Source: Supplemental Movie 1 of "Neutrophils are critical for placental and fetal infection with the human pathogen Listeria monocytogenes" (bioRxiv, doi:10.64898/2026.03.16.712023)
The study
The authors ask how the bacterium Listeria monocytogenes (Lm) reaches the placenta and fetus early in infection, using mice, human blood cells and trophoblast cell lines.

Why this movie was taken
To watch Lm in the placenta of a living, anaesthetised pregnant mouse (E13.5-15.5) by multiphoton intravital microscopy. The mice are KIE16P, with E-cadherin humanised so that Lm internalin A can bind it; for imaging they were crossed with Sca1-GFP mice, but no green channel is apparent in the frames. Lm was infused through a carotid artery catheter. Blue: fluorescent dextran in maternal blood, outlining maternal vessels. Red: Lm (probably the Tomato-expressing strain; not stated for this movie). Left panel: fluorescence. Right panel: 3D reconstruction of the same field, with vessels as pale blue surfaces and Lm as red spheres. Title text overlaps early frames. Printed clock 0 to 17 min; how 0 min relates to infusion is not stated. Scale bar 20 µm; z-step 2 µm.

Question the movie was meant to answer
Where are the bacteria relative to the maternal placental vessels, and how do their number and position behave over time?

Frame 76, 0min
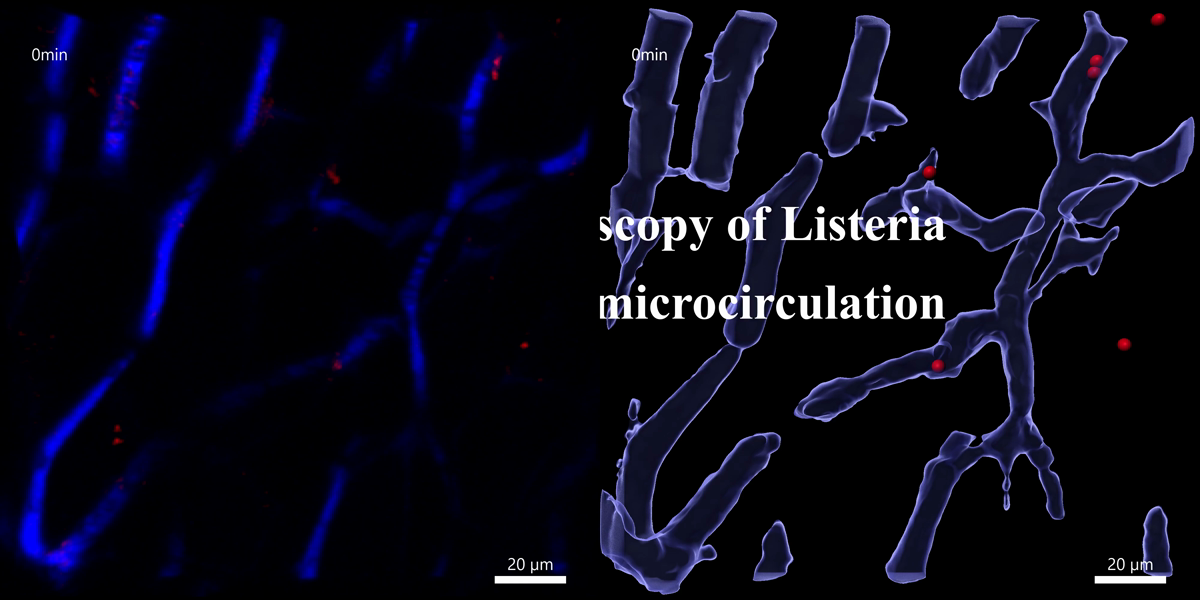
Maternal blood runs here through a branching network of channels, most only about 5 to 8 µm wide, so blood cells would pass nearly in single file. Dextran fills the plasma, and the dark cross-bands in several segments are probably red cells excluding the dye as they pass during scanning, which suggests the blood is flowing. In the mouse labyrinth, maternal blood spaces are lined by trophoblast rather than endothelium, with fetal capillaries beyond it. The frame shows neither lining nor fetal vessels, so the placental layer cannot be identified.

Lm carried in by the blood must be retained against flow before it can cross toward the fetus. It could adhere directly, with internalin A binding the humanised E-cadherin wherever that is accessible, or arrive inside blood cells, which are unlabelled here. The movie tests whether bacteria pass through, lodge or accumulate.

At 0 min Lm is already present but sparse. Six spheres mark it: two close together in one vessel, two on or against side branches, and two away from any rendered vessel. Those two may be extravascular or in channels too weakly filled to be rendered. Fainter specks near other vessels received no sphere, so six is probably a conservative count. One time point cannot distinguish arrested from passing bacteria.

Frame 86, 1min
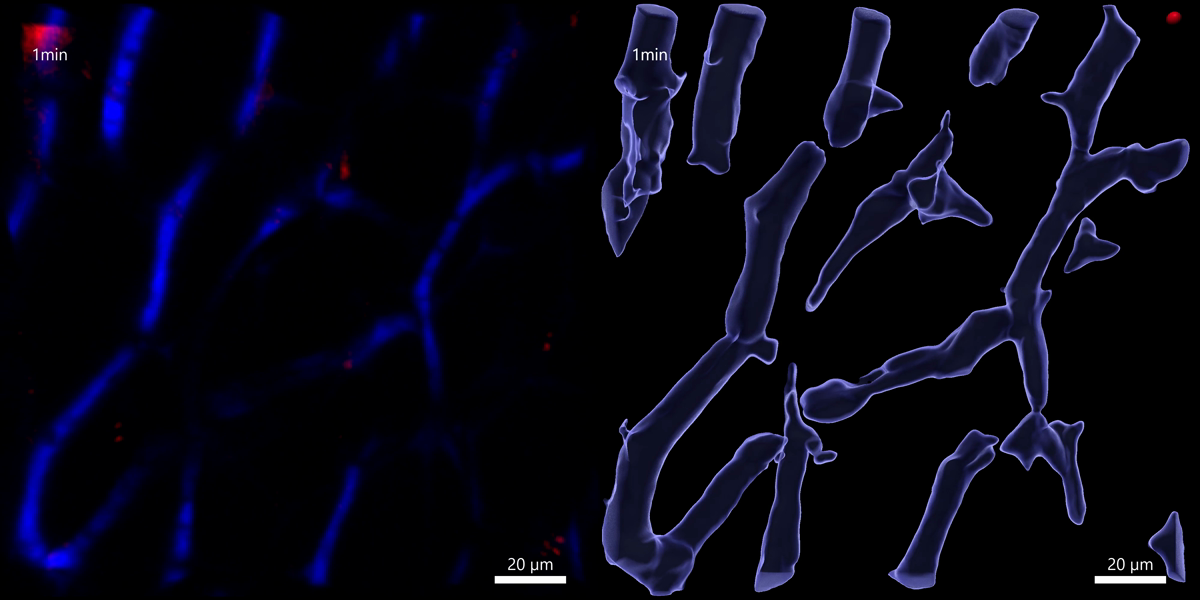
Some Lm appears to be held in place for about a minute, far longer than free-flowing blood should take to cross this field. The pair in the upper right vessel stays together on its segment for most of the interval, then is largely gone by 1 min, with only a faint speck left. It may have detached, or the tissue may have moved it out of focus.

Spheres fall from six to one, but this is not clearance: Lm signal persists beside both side branches, and an unmarked pair stays beyond the filled vessels. New specks appear at the lower right. A broad patch, roughly 10 µm across, flares over the upper left vessel; it could be clustered or cell-associated bacteria, or autofluorescence, and it received no sphere.

Maternal plasma now shows in a thin channel running down from the upper side branch, while that branch's link to the main trunk fades. Flow could have been rerouted, but the network also shifts slightly, so a change in focal plane is at least as likely.

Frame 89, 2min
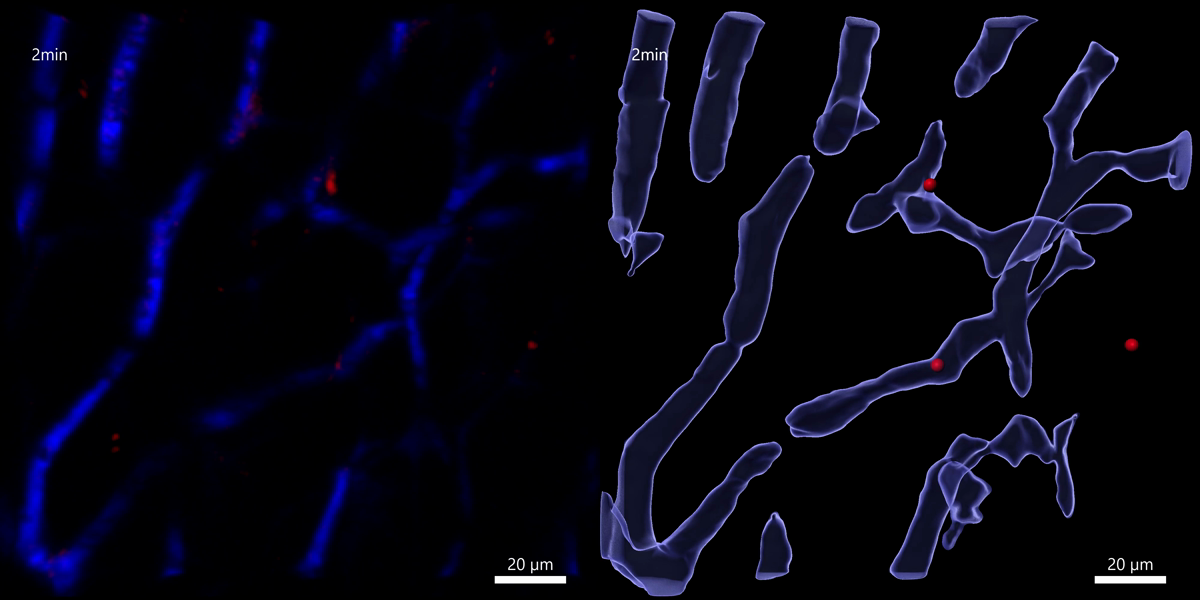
Some Lm is being retained in the placental tissue rather than carried along by the blood. Bacteria at both side branches persist, as do the lower-left pair, in the space enclosed by the bend of the long left channel, and a speck at the right, beyond the filled vessels. The pair on the upper right vessel shows again, faintly and in place, so it probably dimmed rather than detached. Signals along the side branches and at the right shift a few micrometres in the same direction as nearby vessels, as expected if they are held by the tissue. Adhesion to the channel lining, wedging, or residence inside an arrested blood cell could all do this; without a lining or leukocyte label, internalin A's role is untested.

The rise from one sphere to three is mostly re-detection, since signal was already present at all three sites. Other signal is transient: the broad upper-left patch and the lower-right specks are gone, through passage or loss of focus.

The upper side branch's link to the trunk refills while the thin descending channel fades, which favours a focal shift over lasting rerouting. Dark bands in the plasma again suggest red cells are passing.

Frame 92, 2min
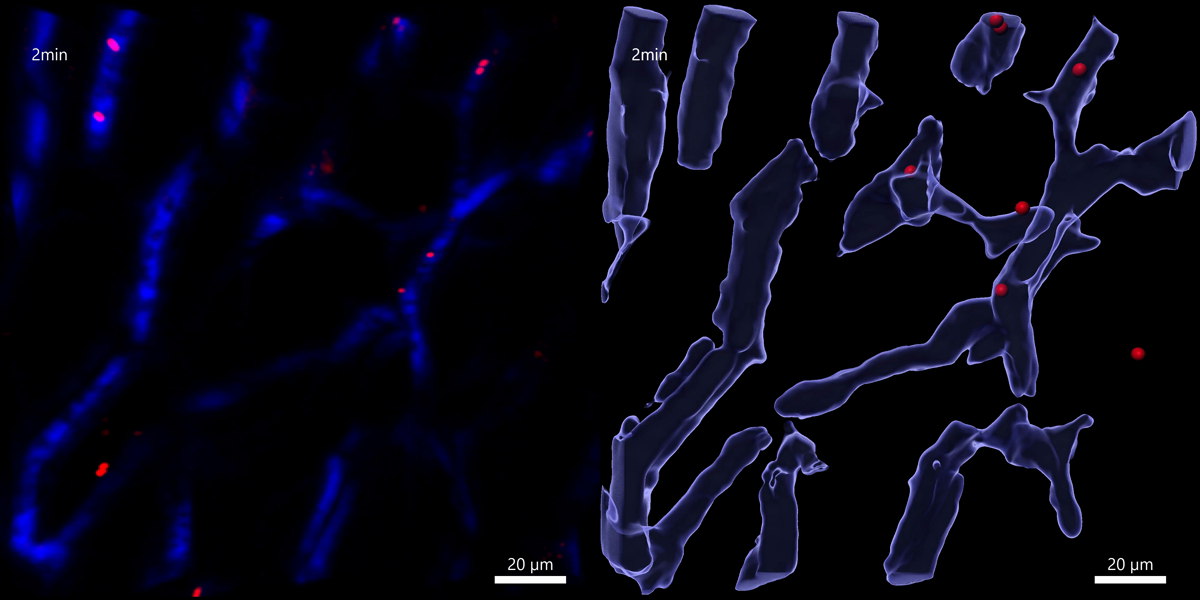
Several bacteria become visible at once in separate maternal channels, which fits a new batch of Lm arriving in the blood. Two sharp, bright spots now overlap plasma in an upper left vessel that had neither, two lie on the main trunk, and others appear at the top and bottom edges. A single time point cannot show whether they have stopped. A focal shift probably contributes, because channel outlines change too.

In the upper right vessel a much brighter pair now lies over the plasma, while a faint speck of the older pair remains just beside it. The bright pair is therefore probably newly arrived, and the dim signal a resident.

Retention is uneven. Signal persists at the upper side branch, though dimmer, and at the distant right site, but the lower side-branch bacterium disappears from view. Beyond the filled plasma at the lower left, a bright pair appears about 10 µm from the older lower-left pair. The older pair is still faintly in place, so the bright one is an addition and not the same pair displaced.

Seven spheres replace three, yet the bright upper left spots and the lower-left newcomer have none, so the rise is undercounted.

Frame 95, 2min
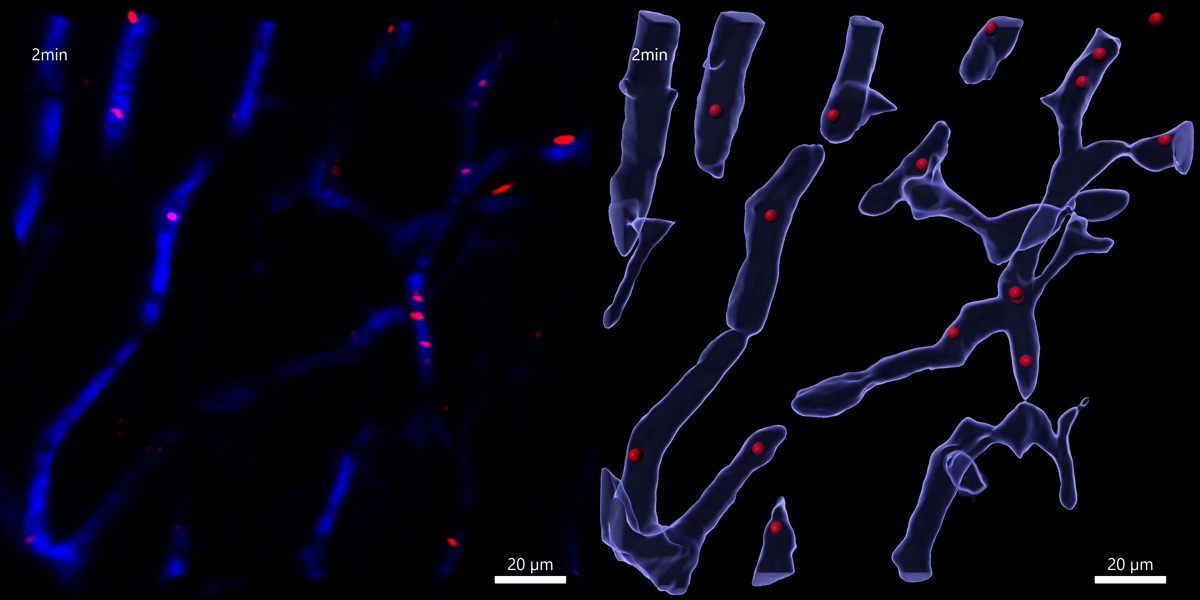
Lm now appears along more of the maternal channels, supporting continued delivery in the blood. A sharp bacterium overlaps plasma in the long left vessel, which lacked one before, and four lie in a row along the trunk where two sat just above. Some of this group may have moved downstream, but the sampling is too coarse to track them. Two bright, stretched signals near the right-hand branch are about 6 µm long, exceeding a typical single rod; they could be bacteria in pairs or moving during the scan.

Arrivals and residents now separate in the same places. The bright lower-left newcomer is gone by this view, while the older pair near it stays put, dim but spaced as before. In the upper right vessel the bright pair is gone too; one bright bacterium lies farther along the plasma, and the faint older pair is left where it was. The lower bacterium in the upper left vessel shifts with its channel, so it may be held, and dim signal persists at the upper side branch and distant right site.

Spheres roughly double to about fifteen, but several mark faint or invisible signal while one bright streak has none, so the true gain is uncertain.

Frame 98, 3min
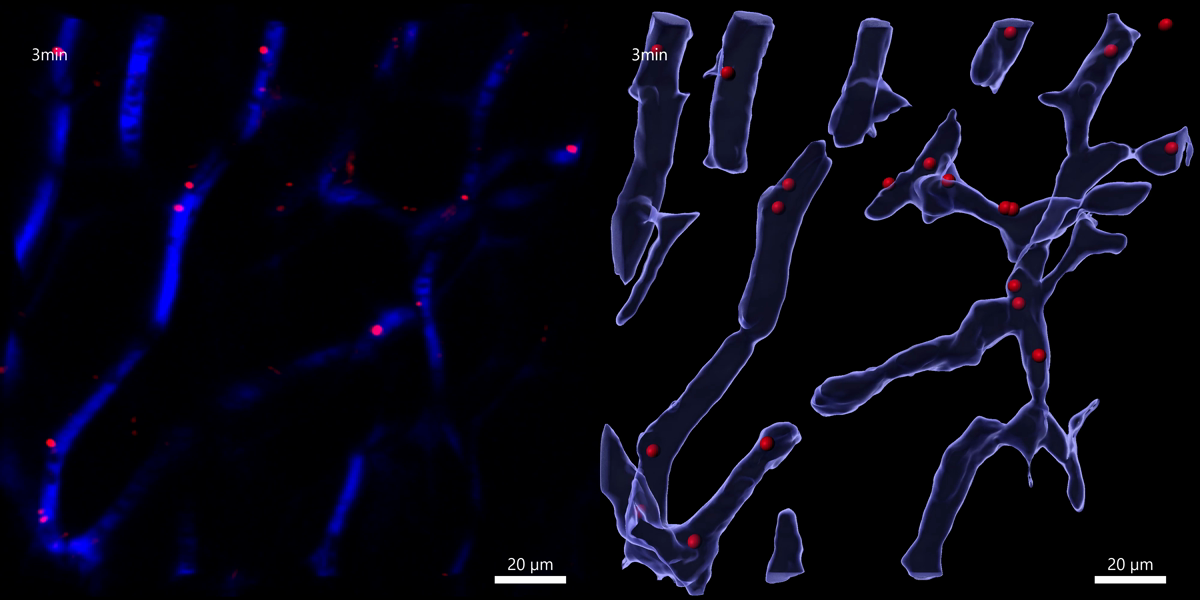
Lm is turning over at most sites while a few bacteria stay put, so blood delivery and local retention seem to run side by side. Of the four bacteria lined up on the trunk, only a small speck remains near the junction, and both bright ones in the upper left vessel are gone; flow probably carried some on, though loss of focus could also do this. Meanwhile, the long left vessel carries a bright pair where it had one, and new signals appear near its lower bend. A bright, round signal about 3 µm across now sits on the lower side branch, several micrometres from the faint earlier one, so it may be a new arrival.

One of the two stretched signals persists at the far right, now compact and displaced with its channel, which favours arrest there; the other has vanished. Signal also persists at the upper side branch and distant right site. Dim specks outside filled channels increase, but crossing is not shown.

Spheres rise to about 19, yet the bright side-branch signal has none.

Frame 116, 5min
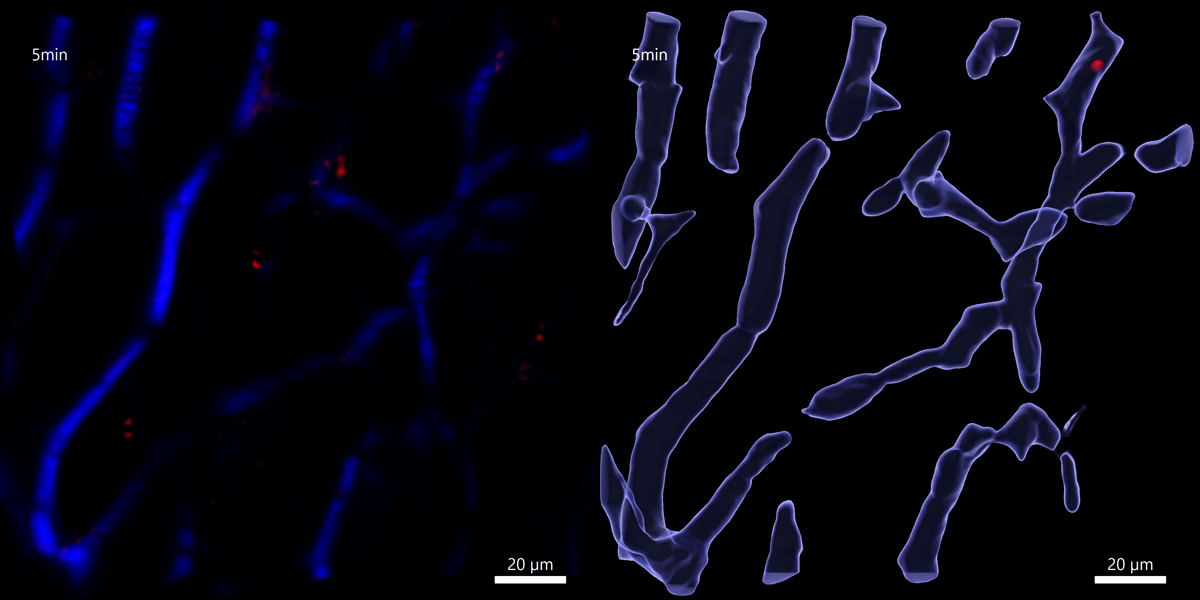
The wave of Lm in flowing maternal blood largely passes during this interval, but it may leave one new bacterium or small group behind. For about the first minute, bright bacteria keep appearing at new positions in the long left channel and neighbouring vessels, and a small cluster gathers along the faintly filled channel that rises from the long channel's lower bend. Bright signals over plasma then fall from about eleven to none by 5 min. The channels stay filled and similarly focused, so focal drift alone is a poor explanation. The infused pulse has probably washed through; in mouse spleen, dendritic cells interact with injected Lm within 2 min (PMC3063765).

A new resident appears inside the wide loop between the long left channel and the trunk, where no signal was seen at 0 to 1 min. It becomes clear late in the third minute, about 7 µm from a small plasma-filled spot that may be a narrow channel seen end-on, then brightens and closes to 4 to 5 µm. Lodging bacteria or a slowly crawling infected cell would fit, but a depth change could also shift it, and a faint speck nearby at 2 min leaves its arrival time uncertain.

Older signal persists at the upper side branch, the distant right site, the lower-left pair and a speckled cluster beside an upper vessel. Spheres drop from about 19 to one because these residents go unmarked, so clearance is overstated.

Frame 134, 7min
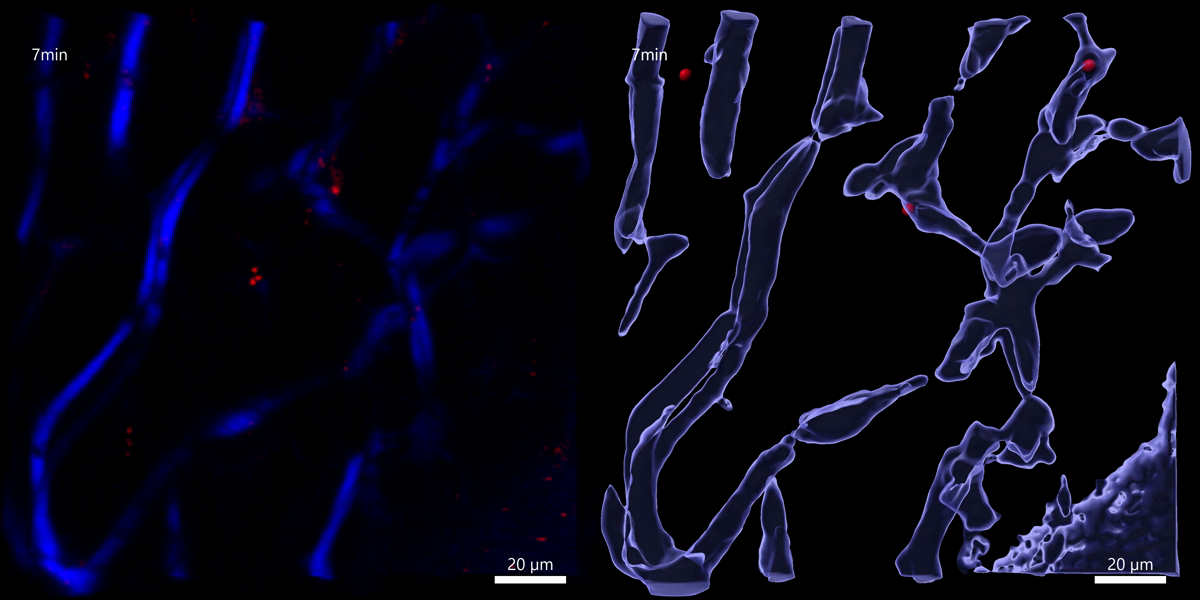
Maternal blood now carries only a trickle of Lm past a stable set of residents, which supports the idea that the main pulse has washed through. Single bright bacteria appear in plasma on the channel rising from the long channel's lower bend, the trunk, the long left channel and an upper left vessel, each gone at the next view, as expected for passage in flow. Meanwhile Lm signal persists at the upper side branch, inside the loop, at the lower left and beside the upper vessel. The loop resident now lies within about 3 µm of the small plasma-filled spot beside it. The upper right vessel also keeps a faint pair against its plasma, so at least one resident may be intravascular.

By 7 min the residents look more numerous: the loop resident resolves into three spots, as it briefly did near 5 and 6 min, and the side-branch group spreads. Growth is unlikely within two minutes, since Lm typically takes most of an hour or longer to divide. Channel outlines shift and double at the same moment, so tissue movement or refocusing probably explains the change. The lower-right specks coincide with a grainy false vessel surface, so they are weak evidence for new bacteria.

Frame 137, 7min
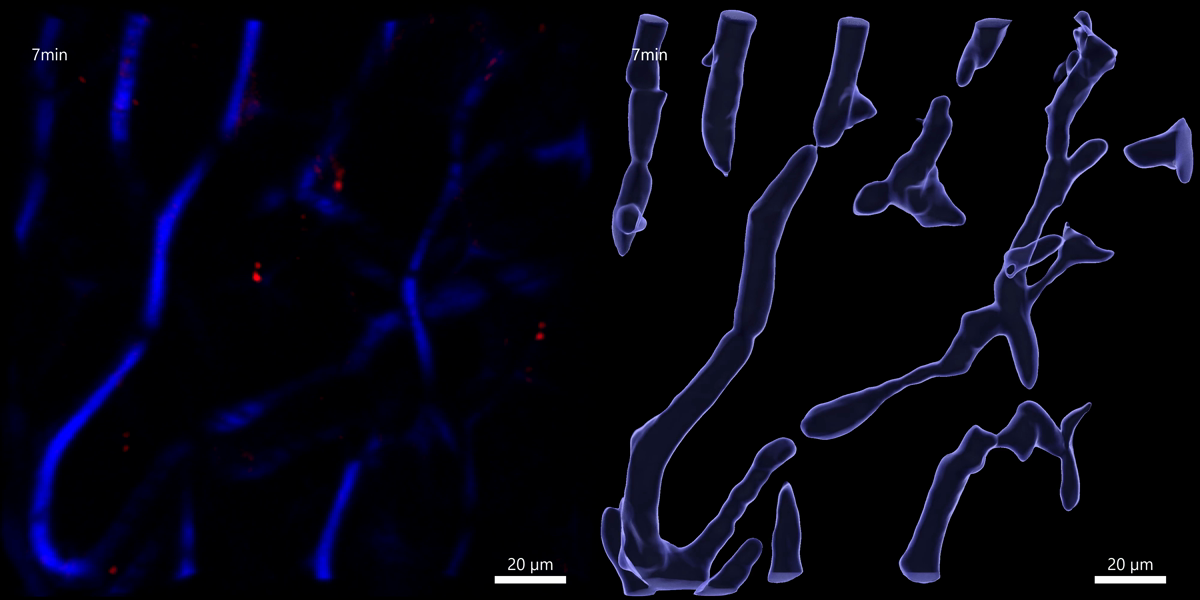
Lm remains lodged at the same few places while almost none rides in the plasma, so retention now dominates over delivery. The loop group reads as a bright pair again rather than three spots, and the side-branch group draws tighter. Channel outlines that were doubled are single again, and the lower-right specks vanish along with the false vessel surface. This strengthens the view that tissue movement or refocusing, not growth or new arrivals, caused the apparent rise.

Signal also persists beside the upper vessel, along the upper right vessel and, more dimly, at the lower left. A bright pair is clear again near the distant right site, probably the earlier resident back in focus. Small specks over an upper left vessel and at the lower bend of the long channel may be late bacteria in the blood; one view cannot show whether they have stopped.

No spheres remain despite these residents, so zero does not mean clearance. Most still lie outside filled plasma, but crossing toward the fetus is not shown.

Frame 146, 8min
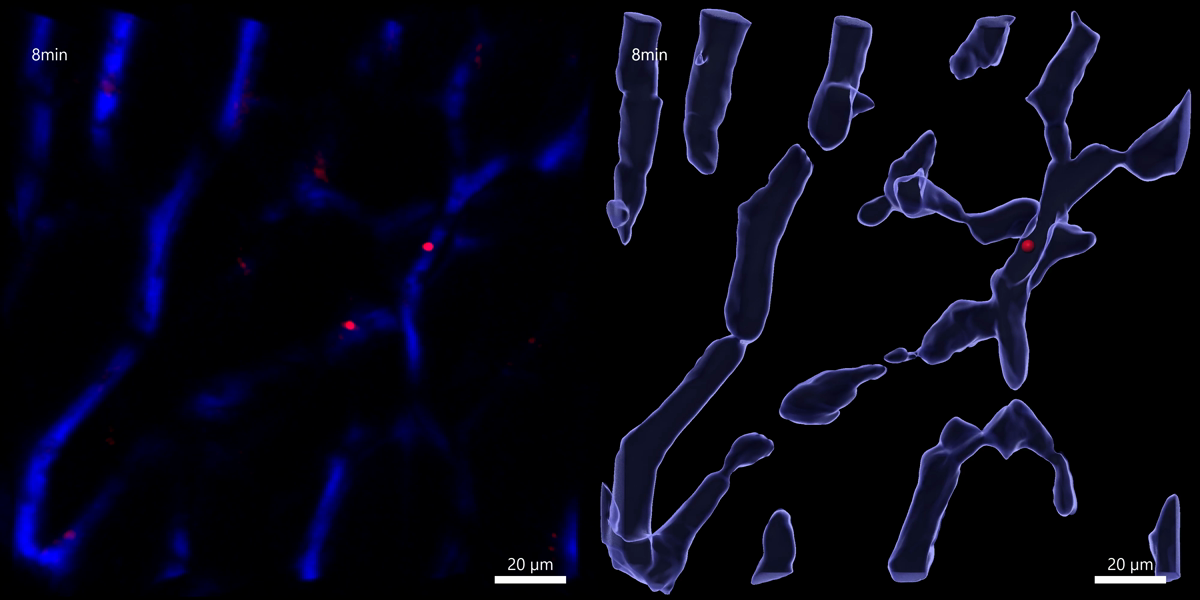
Lm is still reaching the maternal channels, but no newcomer is shown to stop there. A bright signal about 3 µm across, large enough for one or two bacteria or a small blood cell's cargo, appears on the trunk just above its main junction, and one like it is there in the next view, about 20 s later. It lies about 4 µm farther up the channel while the junction shifts the opposite way, so moving tissue does not carry it. Slow sliding along the lining or replacement by another bacterium could explain this; firm arrest would not.

A second bright signal appears on the lower side branch only at the last view. It lies about 4 µm from a faint speck near the place where Lm signal was seen at 0 to 2 min, so it looks like a separate bacterium and its arrest is untested. Another at the left margin is lost as the tissue shifts that way, perhaps leaving the field.

The older residents persist but dim, especially inside the loop and at the distant right site. A focal change is likely, since the upper side branch's link to the trunk fills again; killing is not shown. The single sphere marks only the trunk bacterium.

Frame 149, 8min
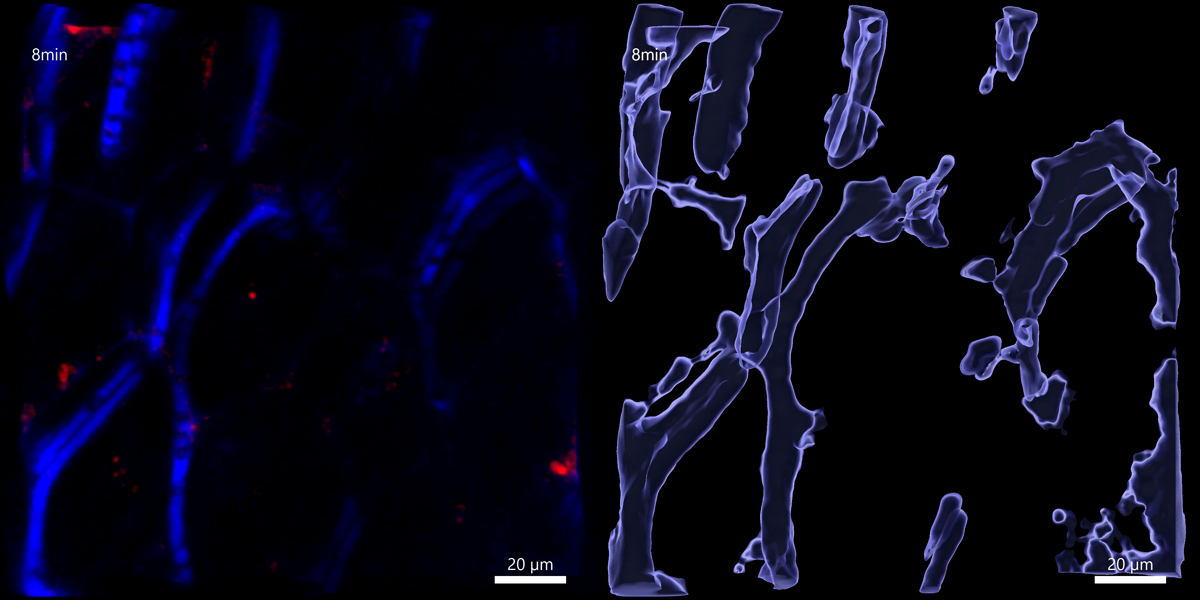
The placenta itself probably moved, or the focus changed, within a single step, so this interval says little about how Lm behaves. The right-hand trunk and its side branches vanish together, while an arched channel and a second long channel appear in their place. The upper left vessels stay nearly where they were. Blood rerouting is unlikely to redraw so much of the network at once, and the doubled channel outlines fit movement during the z-stack. Regular dark bands in one upper left vessel suggest that red cells still fill it, probably in flow.

The two bright bacteria on the trunk and lower branch disappear with their channels, so the possible arrest on the trunk can be neither confirmed nor ruled out. A sharp spot beyond filled plasma lies near the old loop site and may be that resident. Irregular patches up to about 8 µm across appear near both side edges; these could be cell-associated bacteria, autofluorescence or motion-smeared signal. The loss of the only sphere therefore shows neither clearance nor crossing.

